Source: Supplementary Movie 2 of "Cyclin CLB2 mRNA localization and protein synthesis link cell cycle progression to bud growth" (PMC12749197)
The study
CLB2 encodes a B-type cyclin needed for mitosis in Saccharomyces cerevisiae. The authors image its mRNA and protein in single fixed and living cells through the cell cycle, and ask how the mRNA is distributed and whether this matters for protein synthesis and growth.

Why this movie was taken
It is the fast live view of the mRNA, complementing slower time-lapse at 2-min intervals. The cells carry endogenous CLB2 tagged with 24 MS2 binding sites (MBSV6) in its 3' UTR and are otherwise not mutated for mRNA transport. The mRNA is detected with GFP-tagged MS2 coat protein and shown in black on a light background. Cdc10-tdTomato, marking the bud neck, is magenta. One single focal plane was filmed, so spots can leave and enter focus. The legend says one plane every 50 ms, the main text 100 ms; the printed clock runs 0 to 44 s over 441 frames, which fits about 100 ms per frame. Single panel; scale bar 2 µm.

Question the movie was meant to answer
Where are CLB2 mRNAs in a living budded cell, and how do their positions and numbers change over seconds?

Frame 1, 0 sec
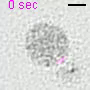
This budded yeast cell is between S phase and mitosis, when it normally makes CLB2 mRNA to supply the cyclin that activates Cdk1 and drives mitosis. The septin Cdc10 sits at the neck between a mother about 4.5 µm across and a clearly smaller bud, so the daughter is still growing and the cytoplasms are probably still connected. Each CLB2 transcript carries 24 MS2 loops, and coat protein-GFP gathered on them makes a spot above the unbound pool.

The clearest spot lies inside the bud, over a micrometre beyond the septins, so at least one CLB2 mRNA, or a cluster of several, has probably already passed from the mother nucleus through the neck. A fainter spot at the mother's edge near the neck may be another transcript; the mottling elsewhere in the mother is mostly unbound coat protein and noise, not countable mRNAs. In other work, bud-localized yeast mRNAs such as ASH1 are bound by She2 and She3 and carried along actin cables by the myosin Myo4 (PMC7650813). This cell's transport machinery is intact, but one frame cannot separate transport from diffusion or show anchoring. Filming one plane about ten times per second tests whether the bud mRNA stays, roams or returns, although a spot may also vanish simply by leaving focus.

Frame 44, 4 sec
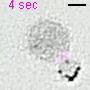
The bud now holds several CLB2 mRNAs, which gather beneath its far edge instead of staying as one lone particle. Coat protein-GFP forms an almost continuous arc about 2 µm long there, with separate spots at the bud's flank and just past the septins. Neither diffusion nor a myosin would normally carry one mRNA that far in a single exposure, so the arc is more likely several neighbouring transcripts, though smearing cannot be excluded. Bud spots came and went within a second before this, so these mRNAs are mobile. The septin signal is also more diffuse now, so a focus shift may have revealed transcripts already there, and the rise is not evidence of new arrivals.

A transcript lingers at the bud-side rim of the septins for about 3 s, visible in most exposures from 0.7 sec, then by 4 sec a spot, probably the same one, lies half a micrometre deeper in the bud. Its earlier passage from the mother was not seen. In the mother, the faint candidate near the neck lasted half a second. Two clearer transcripts then stayed for 1 to 2 s, one on the side away from the neck and one at the edge over 2 µm from it. The bud bias suits directed transport plus cortical retention, which remain inferred.

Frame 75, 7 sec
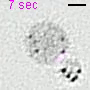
The CLB2 mRNAs in the bud keep changing places but stay mainly in its outer half. The arc breaks into separate coat protein-GFP spots, about four or five by 7 sec, supporting the earlier reading that it was several neighbouring transcripts. Their spacing changes within half a second, which fits loosely held or confined particles rather than rigid anchoring; the small bud itself also limits their roaming.

On the mother side, a transcript appears at the cell edge near the neck at about 5 sec. Half a second later a spot, probably the same one, sits against one end of the septin band and stays there for at least a second. An mRNA carried along actin toward the bud could pause here, but diffusion could also bring it, and no crossing is seen.

By 7 sec several distinct spots also lie near the mother's periphery, so not all CLB2 mRNA is in the bud. They probably moved into focus, since export or synthesis cannot be inferred from one plane.

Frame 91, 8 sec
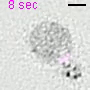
The bud keeps its group of CLB2 mRNAs while their arrangement changes every few tenths of a second. Spots of coat protein-GFP line the outer bud edge, fuse into a short arc, then separate into three or four again. Repeated reforming at the same edge strengthens the case for loose cortical retention, although bud size alone still restricts them.

The mRNA at the neck end fades within about half a second. Cdc10 then resolves into two points, as expected when the plane cuts through the septin ring, before blurring into a band again. Focus is therefore shifting, and the fading need not mean departure. A spot just bud-side of the neck stays for about a second. For part of that time a faint spot lies on the mother side near the same end of the ring, in one exposure clearly together with it, so these are two transcripts and not one entering the bud.

Most mother spots are lost, probably from focus. One candidate persists near the periphery away from the neck, suggesting that not every transcript is promptly carried budward.

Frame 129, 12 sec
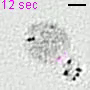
The CLB2 mRNAs in the bud now spread around its periphery, including the side nearer the neck, so retention is not limited to the far tip. After a few coat protein-GFP spots at 9 sec, a broken ring appears at 12 sec, then five clear spots remain half a second later. That is too fast for synthesis or decay, so focus, merging and movement probably change the count. The ring suggests cortical association, though it need not be anchoring.

At the mother side of the neck, a transcript waits beside the septins from about 11 sec, and a spot, probably the same one, then overlaps the Cdc10 band. This is the best candidate yet for entry into the bud, but the strong bud-side spot was already there, so no crossing is shown.

Two adjoining strong spots appear at the mother's far edge, probably two mRNAs or one that moved during exposure. Fainter spots wandered nearby from 10 sec, so some CLB2 mRNA still explores the mother far from the bud.

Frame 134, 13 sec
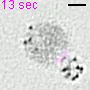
Within the bud, the CLB2 mRNAs now differ in mobility. Two close pairs, one at the tip and one on a flank, shift only a few tenths of a micrometre in half a second, as expected for loosely held transcripts. The particle just past the septins instead drifts about 0.6 µm along the bud's side, away from the neck, and weakens. On the opposite flank, the strongest spot elongates and breaks into several weaker ones, so it was probably a cluster of transcripts rather than one mRNA.

In the mother, the far-edge pair separates, favouring two mRNAs over one smeared by movement; a third appears nearby and stays. Another travels almost 1 µm roughly neckward in about 0.3 s, then fades. That could be a transport run, but diffusion covers similar distances and the path is too short to decide.

The spot overlapping Cdc10 dims for about 0.3 s, then a faint streak lies toward the bud-side half of the septin band. That is what a transcript moving through the neck would show, though the dim gap leaves room for a second mRNA coming into focus.

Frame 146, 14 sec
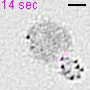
The neck now gives its first traceable candidate for CLB2 mRNA entry. The faint streak in the septin band sharpens into a spot at the band's bud-side edge. Linked back through the dim moment, its path runs about 0.9 µm in 1.2 s, from beside the septins in the mother to just inside the bud. It is probably one transcript passing, though two mRNAs seen in turn remain possible, and transport or diffusion would be fast enough. The signal then stretches along the band and resolves into two spots, so a second transcript was probably there or joined it. That one stays against the other end of the septins for about half a second and edges back onto the Cdc10 signal, so movement near the neck is not only budward.

At the bud tip, the close pair barely moves for over a second, the best evidence yet that some mRNAs are held, probably at the cortex. The flank cluster keeps regrouping, and a strong spot appears nearer the neck, from that cluster or from another plane.

In the mother, the far-edge pair becomes one spot, by merging or focus loss. It stays peripheral, then shifts about half a micrometre along the edge, so residence at the cell periphery is not unique to the bud.

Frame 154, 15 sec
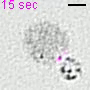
The neck keeps a CLB2 mRNA beside the septins for about a second: the spot at one end of the Cdc10 band changes from just bud-side to overlapping the septin signal, then stays there. This suggests lingering or tethering at the neck, although one plane cannot show whether it sits beside or within the opening. Near the other end, two bud-side spots persist, supporting the presence of separate transcripts, but none visibly crosses.

In the bud, transcripts on one flank weaken while others regroup along the tip, on the opposite flank and in the interior. An interior spot lasting about half a second argues against all of them being held at the cortex; focus probably contributes to the fading.

In the mother, the far-edge mRNA moves about 0.8 µm inward and along the edge, reverses within a few tenths of a second, then disappears. Another shifts roughly half a micrometre away from the neck. Such reversals fit diffusion better than steady transport, without excluding short runs.

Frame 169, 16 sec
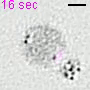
The neck keeps CLB2 mRNA at the same end of the septin ring, but on the mother side by 16 sec. The spot overlapping Cdc10 shifts to the septins' mother-side edge and fades. Two spots then appear there, one beside the septins and one overlapping them, before a single one remains beside the band. This suggests one or two transcripts lingering near the opening and moving back and forth; no entry is visible.

In the bud, a strong interior spot holds its position for about 1.5 s while its neighbours regroup. This weakens the earlier use of interior position against cortical retention: it may be attached to bud cortex above or below the midplane, or to an internal structure. The tip spots merge, then weaken, and eight or nine spots are now resolved, so mobile and held mRNAs coexist.

In the mother, two bright spots appear within about 0.3 s at the edge opposite the neck. They probably entered focus, showing again that some CLB2 mRNA remains far from the bud.

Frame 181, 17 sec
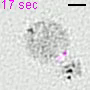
The neck loses its CLB2 mRNA at one end of the septins and shows one at the other. The mother-side spot weakens as it shifts onto the edge of the septins, then disappears within about 0.4 s. A faint mark follows within the Cdc10 band, and at about 17 sec a spot lies at the mother-side edge of the opposite end, where it sharpens half a second later and then overlaps a bright septin point. These marks could be one transcript moving along the ring or a second arriving from the mother. Cdc10 sharpens at the same time, so focus has shifted too and the loss need not be departure. Either way, an mRNA now stands on the mother side of the neck and is moving onto the septins.

In the bud, the interior cluster stays nearly in place for another second and a tip spot persists, strengthening the case for held mRNAs. A flank spot stretches toward the cluster, which then lengthens, so the two probably merge. Outer-flank spots blur away, more likely from focus than decay.

In the mother, the far-edge pair coalesces within about 0.6 s, then the remaining spot slides some 0.7 µm along the edge while fading. Its path brings it no closer to the neck, which fits local, periphery-confined diffusion better than budward transport.

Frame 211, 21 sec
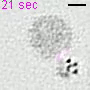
The neck gives the clearest sign yet of CLB2 mRNA entering the bud. The coat protein-GFP spot that stood on the mother side of the septins just before 18 sec overlaps Cdc10, reaches its bud-side edge, stays there about 0.4 s, and then lies about 1 µm inside the bud by 19 sec. It can be followed in all but one or two exposures, about 1.3 µm along the neck axis in 1.2 s, so this is probably one transcript passing through. In other work, ASH1 particles moved at 0.2 to 0.44 µm/s (PMC7650813). The faster, stop-and-go path here fits a short motor run or diffusion, and one passage cannot decide.

Inside the bud, the interior spot or cluster changes shape but stays within about half a micrometre for some 3.5 s, extending the evidence for local holding if it is the same material. The tip transcripts remain at 18 sec, then lose their distinct signal, so tip residence lasts seconds here or is interrupted by focus. Resolved spots fall to one dominant particle, then return to four or five by 21 sec, too fast for synthesis.

The mother briefly shows faint transcripts along its far edge, then almost none, while the bud keeps strong spots, supporting a bud bias in this plane.

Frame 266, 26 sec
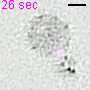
The bud goes from about half a dozen resolved CLB2 mRNA particles to one dominant one, then to two adjoining bright spots with two weaker ones nearer the neck. Cdc10 shrinks over the same seconds from a 2 µm band to a compact patch before broadening again, as expected when the plane grazes the septin ring rather than cutting its middle. Focus or tilt therefore probably explains most of the fall, not decay or exit.

From 22 to 26 sec the dominant particle, if the same, roams only about half a micrometre relative to the neck. Its weak neighbour toward the tip brightens nearly in place. Both fit local holding, perhaps at the cortex above or below the midplane. The neck-side spots stay on the bud side of the septins, so no crossing is visible.

In the mother, a spot at the far edge is lost within a second, one near the flank lasts about a second from 23 sec, and several faint ones follow around the periphery. Some CLB2 mRNA thus probably still resides there, while the bud keeps the strongest particles.

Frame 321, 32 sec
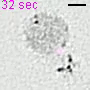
The bud keeps a pair of CLB2 mRNA particles near its tip for about 6 s, strengthening the case for local holding, since the inner one appears within a few tenths of a micrometre of the same place in most exposures. Around 28 sec the outer particle grows larger and stronger while the inner one weakens for under a second, still about half a micrometre away, then recovers in place. A neighbouring transcript overlapping the outer one, or a small focus shift, explains this better than new mRNA. Around the pair, transcripts come and go along the flank toward the neck. At 31 sec a strong particle appears at the opposite flank and a second later is in the same place but elongated, fitting two nearby transcripts; it probably entered focus.

In the mother, a spot appears at the edge near the neck at 31 sec and one about 0.4 µm closer to Cdc10 follows. This could be approach to the bud, but diffusion suffices and no crossing is visible. Another lies at the flank, at first 3 µm from the neck; it recurs with gaps of about a second from 27 sec and slides some 0.6 µm neckward along the edge. Strong spots also recur at the far side, so some CLB2 mRNA stays in the mother.

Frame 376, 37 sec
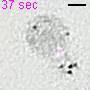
The bud keeps one strong CLB2 mRNA particle nearly in place for about 5 s while its neighbours regroup around it. It lies where the inner particle of the tip pair was, and a spot has occupied that place, within about 0.3 µm, in some nine of ten exposures since 26 sec. That is the most sustained evidence so far for local holding, though a bound cluster, or mRNAs replacing each other at one site, would look the same. Around it, transcripts change from six or so separate spots to a chain along one flank, then to four by 37 sec, so others stay mobile or change focus.

The mother also holds a transcript: the flank spot, about 2.5 µm from the neck, remains from 33 to 37 sec and shifts under half a micrometre, far too slowly for continuous motor transport. Another at the far side stays within about 0.3 µm for some 3 s. Residence at the periphery is therefore not a bud-only property, although the bud still has the strongest particles.

The spot that had seemed to approach the neck vanishes within a second with no traceable entry, leaving that approach unsupported.

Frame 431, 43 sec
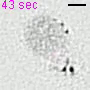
The bud holds its CLB2 mRNAs in a nearly fixed arrangement for about 3 s: from 37 to 40 sec three strong particles keep much the same triangle, as expected if several transcripts are tethered locally rather than roaming. By 41 sec the particle nearest the neck weakens and faint ones appear around it, while two strong ones remain to 43 sec. If they are the same throughout, they drift only about 0.4 and 0.7 µm in 6 s, although the small bud also confines them.

In the mother, the transcript at the flank, about 2.5 µm from the neck, is now traceable within roughly half a micrometre since 31 sec, with gaps under a second, and probably back to 27 sec. This strengthens the case that something carrying CLB2 mRNA is held there too. A second spot appears about 1 µm away at 43 sec, probably from another plane. Those on the far side shift or fade between seconds.

Cdc10 fades and broadens, from focus change and perhaps bleaching. No mRNA visibly crosses the neck in these seconds, so the bud bias here looks like retention of transcripts already delivered.

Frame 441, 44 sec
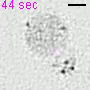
The bud ends the movie still holding its CLB2 mRNAs. The two strong particles draw to about half a micrometre apart, then separate to about 1 µm, each staying within a few tenths of a micrometre of where it began, as expected for loose tethering rather than rigid anchoring. One briefly stretches toward the neck, probably as a neighbouring transcript passes. The weak neck-side particle sharpens almost in place, restoring a triangle; as Cdc10 changes from diffuse to compact and back, focus probably explains this better than arrival.

In the mother, the long-lived flank transcript weakens and is lost for about half a second, and a spot that appears within a few tenths of a micrometre of its place may be the same one. Another appears suddenly at the edge away from the neck in the last exposure, probably from another plane.

Over 44 s, CLB2 mRNA is enriched but mobile in the bud and sparse in the mother. Local holding is supported, and at 12 to 14 and 18 to 19 sec single transcripts probably passed from mother to bud through the neck, but what carried them remains inferred.

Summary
CLB2 mRNA encodes the cyclin that activates Cdk1 for mitosis. In this budded cell, the transcripts in focus lie mostly in the small bud, beyond the Cdc10 septins. In other work, She2, She3 and Myo4 carry bud-localized mRNAs along actin (PMC7650813); that machinery is not visible here. The bud showed one clear particle at 0 s, five at 12 s, eight or nine at 16 s, two strong and two weaker ones at 26 s and three at 44 s. These changes are too fast for synthesis or decay alone, so focus, merging and movement probably explain most of them. Some bud particles shifted within tenths of a second; others kept nearly the same places for seconds, notably at 16–17 s and 37–40 s, which suggests loose tethering. One site near the bud's tip held a spot in about nine of ten exposures from 26 to 41 s. The mother kept a few transcripts, mainly at her periphery. Transcripts lingered at the septins, and two could be followed from the mother side into the bud: one at 12–14 s, through a dim gap of about 0.3 s, and one at 18–19 s, lost for only an exposure or two.

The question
The movie answers this partly. Position is fairly clear: the bud has more distinct CLB2 mRNA particles than the mother in nearly nine of ten exposures, on average about four against one or two, although the mother's volume is much larger. A minority lie at the neck or the mother's edge. Over seconds, particles separate, merge, roam or stay within a few tenths of a micrometre. Resolved bud counts mostly lie between two and eight, highest at 12–17 s and without a lasting trend, so they are not total mRNA numbers. Delivery to the bud was probably seen twice, each crossing taking about a second. One plane of one cell cannot establish copy number, cortical anchoring or whether a motor made those crossings, and drifting focus makes identity across gaps uncertain.

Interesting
Some spots stay at the mother's periphery: one was traceable from about 27 to 43 s, the last 12 s within roughly half a micrometre. It could be a transcript bound to cortical ER or waiting for transport. However, in the slow movie of the same strain a spot at a mother's edge stays in place for about 100 min, through division, which is probably too long for one cyclin mRNA. Some peripheral spots may therefore be long-lived clumps of coat protein or of RNA fragments. I am confident of the residence, but not of the cause. Two-colour FISH of CLB2 coding sequence and MS2 loops, and an untagged CLB2 control, would test this.

Transcripts seem to linger at the septins (1–4 s and 14–18 s), shifting to either side before one moves into the bud. The neck could slow them, or they could pause between transport and local holding. Confidence is moderate for the lingering and low for the cause, because focus shifted. Fast multi-plane imaging of mRNA with Cdc10, in septin or Myo4 mutants, could separate these.

Bud particles break up and regroup (13 s), so some may contain several mRNAs travelling or held together. Chance overlap in a small bud is a strong alternative, so confidence is low to moderate. Single-molecule FISH calibrated for brightness, or two-colour tagging of two CLB2 alleles in a diploid, would test this.

